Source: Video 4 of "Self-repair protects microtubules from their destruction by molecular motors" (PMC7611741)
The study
The authors use purified proteins, without cells, to ask whether molecular motors moving along microtubules affect the microtubule shaft. They use gliding assays (motors fixed to the glass) and motility assays (microtubules anchored, motors walking on them).

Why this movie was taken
It belongs to the motility assays. Microtubules with a GDP-tubulin shaft, 20% fluorescent tubulin, were grown from seeds attached to a micropattern and closed with a stable GMPCPP-tubulin cap; shaft and cap are not attached to the surface. The motor is 10 nM Klp2, a minus-end-directed kinesin-14 from fission yeast; the text describes these motors as unlabelled, so the grey signal should be tubulin only. TIRF microscopy, one image every 3 s; the printed clock runs from 00:00 to 01:30 (min:s), although the legend says 3 minutes. Scale bar 10 µm. Six separate fields in two rows of three; the panels are not individually labelled. A fully black panel probably means that its clip has ended.

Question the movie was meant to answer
What happens to the shaft and ends of capped microtubules over time in the presence of this kinesin?

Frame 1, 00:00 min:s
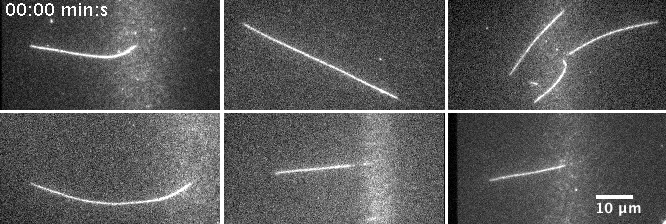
The system is a set of microtubules rebuilt from purified tubulin, each a hollow tube of αβ-tubulin dimers held together only by non-covalent contacts. A GDP-tubulin shaft is inherently unstable: it lasts while its ends are protected, but an exposed end normally peels apart and shortens within seconds to minutes. Here the seed anchors one end to the micropattern and a GMPCPP cap, which barely hydrolyses its nucleotide, protects the other. Klp2 uses ATP to step toward the minus end, which is probably the seed side for most of these filaments. The experiment asks whether that traffic, without any severing enzyme, loosens dimers in the shaft wall until it fails between its protected ends.

At the start most shafts are long and continuous, roughly 20 to 45 µm, and several reach away from the hazy band that is probably the seed-bearing pattern. Some curve smoothly, as expected of stiff but flexible filaments tethered at one end. One filament in the lower middle field already dims and is interrupted near the pattern, with a small spot beyond; this could be early damage, a more weakly labelled seed junction, or a stretch lifted out of the TIRF field. The motors are unlabelled, so their stepping must be inferred.

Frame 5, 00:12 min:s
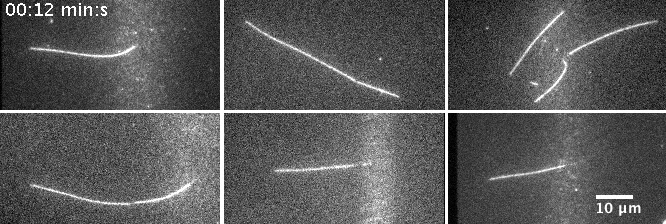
The shafts still hold between their protected ends, but two of the longest are starting to yield locally. The filament in the upper middle field, nearly straight at first, develops a slight bend about a quarter of its length from one end by 00:06. The bend stays in place and grows to about 10° by 00:12, although its tubulin signal is not yet clearly weaker than elsewhere along the shaft. The long curved filament in the lower left field shows a narrow notch mid-shaft with about half the normal signal at 00:12, so it needs confirmation.

A local hinge is what lost dimers would produce, because a wall with missing tubulin is softer and flexes at that point. Klp2 traffic could be pulling those dimers out, but thermal bending, or a lattice defect from growth, could also explain it.

The other shafts keep their lengths, so caps and seeds are still protecting the ends. The interruption near the pattern in the lower middle field has not widened. Exposed GDP ends would probably have retreated by micrometres in 12 s, so a weakly labelled or out-of-plane stretch is now likelier than a break.

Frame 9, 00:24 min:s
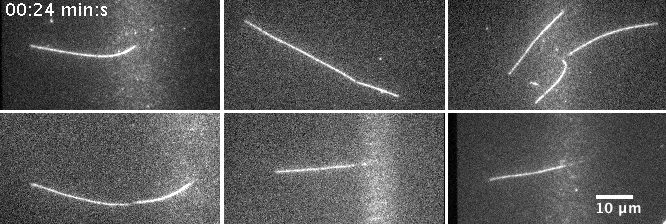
The shafts remain unbroken, but the weak point in the upper middle filament now behaves like a fixed hinge. Its bend stays at the same place through 00:24, with fairly straight shaft on either side. Thermal bending alone should wander and relax, so a local change in the wall is now likelier, either dimers lost under Klp2 traffic or a defect left from growth. A point held by the surface could also fix a kink.

The dim notch in the long lower left filament recurs at the same position, so it is probably real. It does not widen: if it marks missing tubulin, the remaining protofilaments still bridge it, and no exposed ends are running back.

In the upper right field, the long filament's outer arm bends and straightens between images without changing length. That is ordinary thermal motion of a shaft free of the glass, and gives no sign of damage. Caps and seeds still hold everywhere.

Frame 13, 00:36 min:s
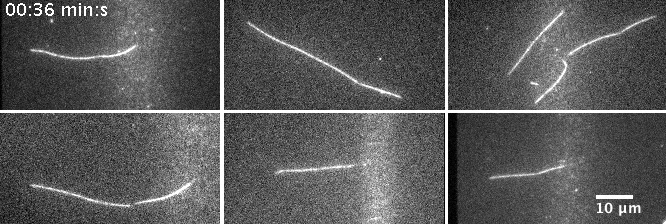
The long lower left shaft now behaves as if hinged at its notch. From 00:30 the outer arm meets the inner arm at an angle of about 15–20°, where the shaft had curved smoothly before, and the signal at the notch drops to between a quarter and about half of the normal level. The wall there has probably lost much of its bending stiffness, as expected if many dimers are gone. Yet the outer arm, unattached to the glass, does not drift away, and the flanking ends do not retreat. A few protofilaments probably still bridge the gap.

Other shafts are softening too. The upper left one develops a narrow dim site about a third of the way out from the pattern, faint at 00:30 and clear at 00:33, with no corner yet. The lower right filament bends repeatedly near its middle, more sharply at 00:36; the upper right arm shows a new kink, and the lower middle shaft bends close to its outer tip, both so far in one image only. The upper middle hinge persists. Bends and notches at internal sites while the outer ends hold fit Klp2 weakening the wall, but without a motor-free comparison, growth defects remain possible.

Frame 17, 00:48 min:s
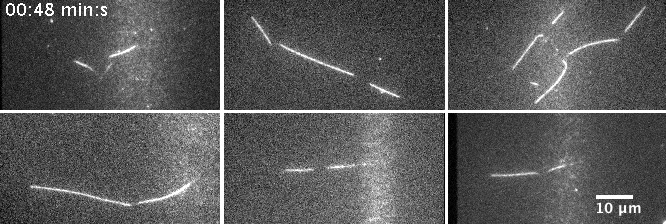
The shafts are now breaking between their protected ends, mostly at sites that had bent or dimmed first. In five of the six fields gaps open inside filaments. The upper middle hinge splits by 00:42 and its gap reaches about 4.5 µm in 6 s; a second break opens at a bend that formed in the outer part at 00:42. The upper left shaft parts at its earlier dim site, with about 6 µm missing within 3 s, and its outer piece then drifts toward the pattern. The lower middle shaft opens at mid-length by 00:42, away from its kinked tip, and the lower right bend parts by 00:48.

In the upper right field the long diagonal filament, unbroken at 00:45 and without a clear notch, lies in two pieces of about 6 and 13 µm at 00:48, the longer one sharply bent at its broken end. The kinked arm beside it shows only a gap of about 2 µm, too narrow to exclude a residual link.

Widening gaps fit newly exposed GDP-tubulin ends peeling apart, though drifting pieces add to them. Repeated internal failure fits dimer removal by Klp2 walking, but illumination damage to labelled tubulin could also contribute. The lower left notch still has not widened; its residual link, or an unusually stable lattice, is holding.

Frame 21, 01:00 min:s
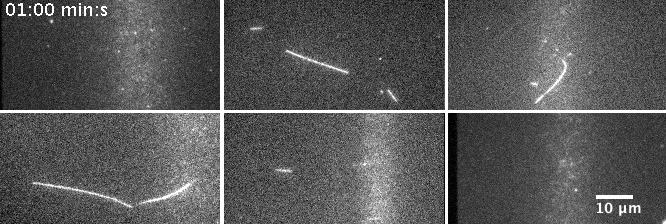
The broken shafts are now coming apart from their new, uncapped ends. The upper right arm shows the order of events: at 00:51 its gap is under 1 µm and both parts have nearly kept their lengths, so a link probably remains; by 00:54 the outer part has come loose. The stump's base then stays put while its free end retreats toward the pattern, from about 14 to 5 µm by 00:57, leaving only a spot at 01:00. This is depolymerization at 1–1.6 µm/s, not drift. The diagonal filament beside it disappears too: its shorter piece is gone by 00:51, and the longer one shrinks from 13 to about 4 µm by 00:54 and is gone by 00:57.

The lower middle stump shrinks back to the spot that marked its base from the start, probably a stable GMPCPP seed. The lower right stump leaves no distinct remnant. The upper left shaft differs: its anchored stump, 9 µm long at 00:48, and its drifting outer pieces are all gone 3 s later. Disassembly would need about 3 µm/s, so detachment is a good alternative.

The upper middle central piece loses only about 4 µm, so exposed ends differ in stability, for unclear reasons. The notched lower left shaft and a curved upper right filament keep their lengths, which suggests that intact shafts remain protected.

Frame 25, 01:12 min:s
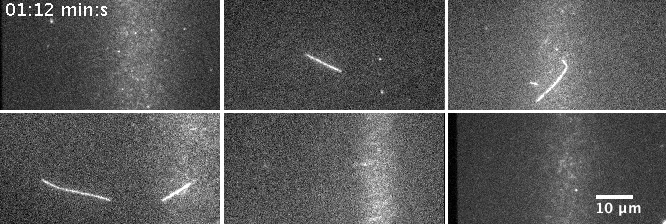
The last long shaft to hold together, the notched lower left filament, finally breaks. Its dim gap stays near 2 µm until 01:03, reaches almost 3 µm at 01:06, then widens to about 8 µm at 01:09 and 14 µm at 01:12. Both flanking ends retreat together, at first about equally fast, 0.9 µm/s each between 01:06 and 01:09; after that the outer arm shortens faster. This supports a residual bridge of protofilaments that had kept the damaged wall together for most of a minute; its loss probably left two uncapped GDP-tubulin ends. The outer arm's far tip moves only 2–3 µm, and toward the gap, so the widening is depolymerization rather than drift.

The upper middle central piece shortens more slowly, from about 18 to 11 µm, mostly from one end. Small detached pieces disappear; the lower middle one rotates freely, so it may have floated away rather than fully disassembled. The curved upper right filament still spans about 14 µm. The hook near its upper end, present since the start, tightens slightly by 01:12, too small a change to call damage. Klp2-driven dimer loss remains plausible, but its stepping is unseen.

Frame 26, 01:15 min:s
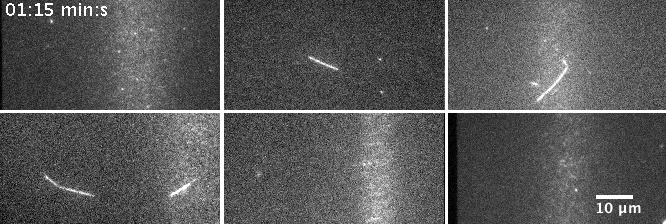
The broken lower left microtubule keeps disassembling from both faces of its break, as expected once a GDP-tubulin lattice loses its protective neighbours. Its gap grows from about 14 to 21 µm in 3 s. The detached outer arm loses about 4–5 µm from the broken end while its far tip shifts only about 1 µm, so loss of tubulin outweighs drift. The pattern-side stump retreats by about 2–3 µm. If the seed side is minus, the faster-shrinking face is a new minus end; one interval cannot show whether polarity, Klp2 arriving there or local lattice quality sets the difference. The outer arm also develops a fixed bend of about 20° near its capped end, perhaps another weak site.

The upper middle piece shortens from about 11 to 9 µm, now losing roughly equal amounts at both ends, which fits two uncapped ends.

The curved upper right filament nearly keeps its length. The signal at the hook near its upper end falls by about a quarter, so a local weakness is now likelier than simple bending, but its wall has not visibly opened.

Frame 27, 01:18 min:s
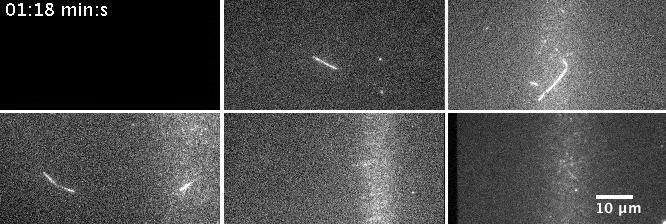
The lower left microtubule keeps unravelling from both sides of its break, and the two faces again shrink at different speeds. The detached outer arm loses about 5 µm from its broken end, leaving roughly 10 µm, while its capped far tip shifts only about 1 µm. The bend in this arm persists and its signal now dims there, so a second weak site is likely. The anchored stump retreats about 3 µm toward the pattern, so the gap reaches about 28 µm. Repeated intervals make a real asymmetry likelier than measurement noise. If the seed side is minus, the outer arm's new minus end, where Klp2 would arrive, is losing tubulin at about 1.6 µm/s against 1 µm/s for the stump. Motor-assisted removal is one guess; with the motor unseen, polarity or lattice quality explains it equally well.

The upper middle fragment loses only about 1–1.5 µm, mostly from one end, so its earlier symmetric loss was not lasting. The curved upper right filament keeps its dimmed hook, but its lower end has receded by about 1 µm since 01:06, so protection there may be starting to fail. The upper left clip has probably ended, after its shaft had already gone.

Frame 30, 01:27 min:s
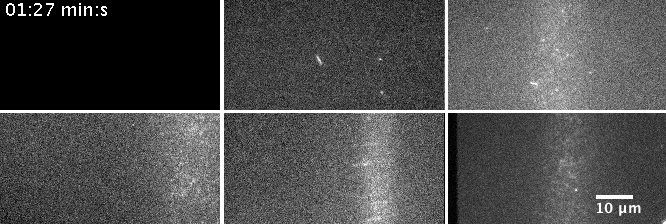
The last continuous shaft now fails, leaving almost no GDP lattice. The curved upper right microtubule, about 14 µm long, loses the segment beyond its dimmed hook by 01:21, and the new end lies at the hook itself. This supports a weakened wall there. Its lower end, which had already begun to recede, retreats about 5 µm in the same 3 s, so that end probably lost its cap or broke nearby. The remaining 6 µm disappears by 01:24, through disassembly, detachment or both.

The lower left outer arm loses another 6 µm by 01:21, its far tip nearly still. Its new end lies close to the earlier bend, so either its broken face kept shrinking, at about 2 µm/s, or the arm gave way at that second weak site. The last 3–4 µm then vanishes, probably partly by floating off. Its anchored stump shrinks to a faint trace, probably near the seed.

The upper middle fragment shrinks more steadily, from 7 to 2.6 µm at about 0.5 µm/s. A short upper right piece keeps its length, probably stable GMPCPP lattice, which argues against bleaching or focus loss.

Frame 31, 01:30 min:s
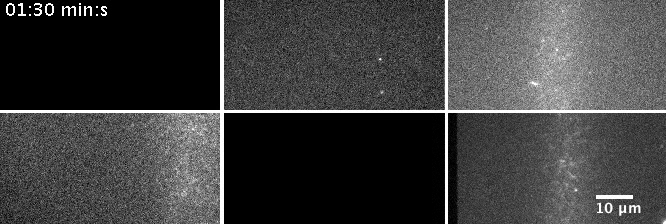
The last visible GDP-tubulin fragment, the central piece of the upper middle microtubule, is now gone. It was about 2.6 µm long at 01:27, and at its earlier 0.5 µm/s roughly 1 µm should remain, so it either sped up at the end or floated out of the TIRF field. It leaves no spot behind, as expected of a piece cut from between two breaks, with neither seed nor cap to stop disassembly.

The short upper right piece keeps its length and nearly all its brightness, as stable GMPCPP lattice should. The small spots that remain in the upper middle, upper right and lower right fields were mostly there at 00:00, several lying off any shaft, so they are better read as tubulin stuck to the glass or separate seeds than as remnants of the broken shafts. The lower middle clip has probably ended, so its blackness is not a loss of tubulin.

Over 90 s, the shafts failed internally, often at sites that had bent or dimmed first, and then disassembled from the exposed ends. This fits Klp2 traffic removing dimers, but only a motor-free comparison could exclude growth defects or light damage.

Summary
A GDP-tubulin microtubule shaft persists only while its ends are protected, here by an anchored seed and a stable GMPCPP cap. From 00:00 to 00:36 all shafts kept their lengths, but some yielded locally: the upper middle one formed a fixed hinge by 00:12, the lower left one a dim notch that became a corner from 00:30, and the upper left one a dim site by 00:33. Between 00:42 and 00:48, gaps opened inside shafts in five fields, mostly at such sites; a long diagonal upper right filament broke without clear warning. Loss of tubulin there would leave uncapped GDP ends, and by 01:00 most stumps and outer pieces in these fields had disassembled, detached or floated away. The notched lower left shaft held until about 01:06, then retreated from both faces at about 1–2 µm/s. The curved upper right shaft failed by 01:21 and was gone by 01:24; the upper middle central piece was gone by 01:30. One short piece, probably GMPCPP lattice, remained, with small spots mostly present from the start. Klp2 walking, removing dimers faster than they are replaced, could explain this, but its stepping was unseen.

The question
Capped shafts soften and break between their ends, then disassemble from the new ends. The original ends mostly hold until then; the curved upper right filament may be an exception, since its lower end receded slightly before it failed. Frames 00:12–00:36 show hinges and notches, 00:42–00:48 the breaks, 00:48–01:00 and 01:06–01:27 the disassembly. The movie answers only partly whether Klp2 is responsible: it has no motor-free or no-ATP comparison and the motors are unlabelled. The study's Supplementary Movie 10 helps: with 10 nM Klp2 and no free tubulin, its shafts were gone within 4 min and three images, while with free tubulin they lasted 60 min and 31 images. Dimer supply therefore matters, and the few images make light damage a weaker explanation. In a related assay with static kinesin-1 and no free tubulin, 85% of capped microtubules survived 30 min [PMC13159159]. Six selected fields cannot give a breakage frequency.

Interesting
1. The lower left notch stayed narrow from 00:12 to about 01:03. A few protofilaments may bridge a damaged wall and restrain its flanking ends; the upper right arm also kept its length for 3 s after a gap appeared. Fairly sure of the delay, unsure of the bridge; electron microscopy of notched shafts, or adding differently labelled free tubulin to test repair, would help.

2. The two faces of the lower left break began equally at about 0.9 µm/s, then the outer one sped up to 1.4–2 µm/s while the stump stayed near 0.9. Yet the anchored upper right stump also shrank at up to 1.6 µm/s and the upper middle piece at only about 0.5, so polarity alone is unlikely to set the rate; Klp2 at a minus end or lattice quality could contribute. Moderately sure of the difference in one filament; if the legend's 3 minutes were right, the rates would halve but the ratio would stand. Laser-cut polarity-marked shafts with and without Klp2 would test it.

3. Five fields broke within about 6 s, after some 40 s of integrity. Damage may accumulate to a threshold, but the authors may have aligned the clips to breakage. Low confidence; survival curves from motor addition, across Klp2 concentrations and light doses, would decide.

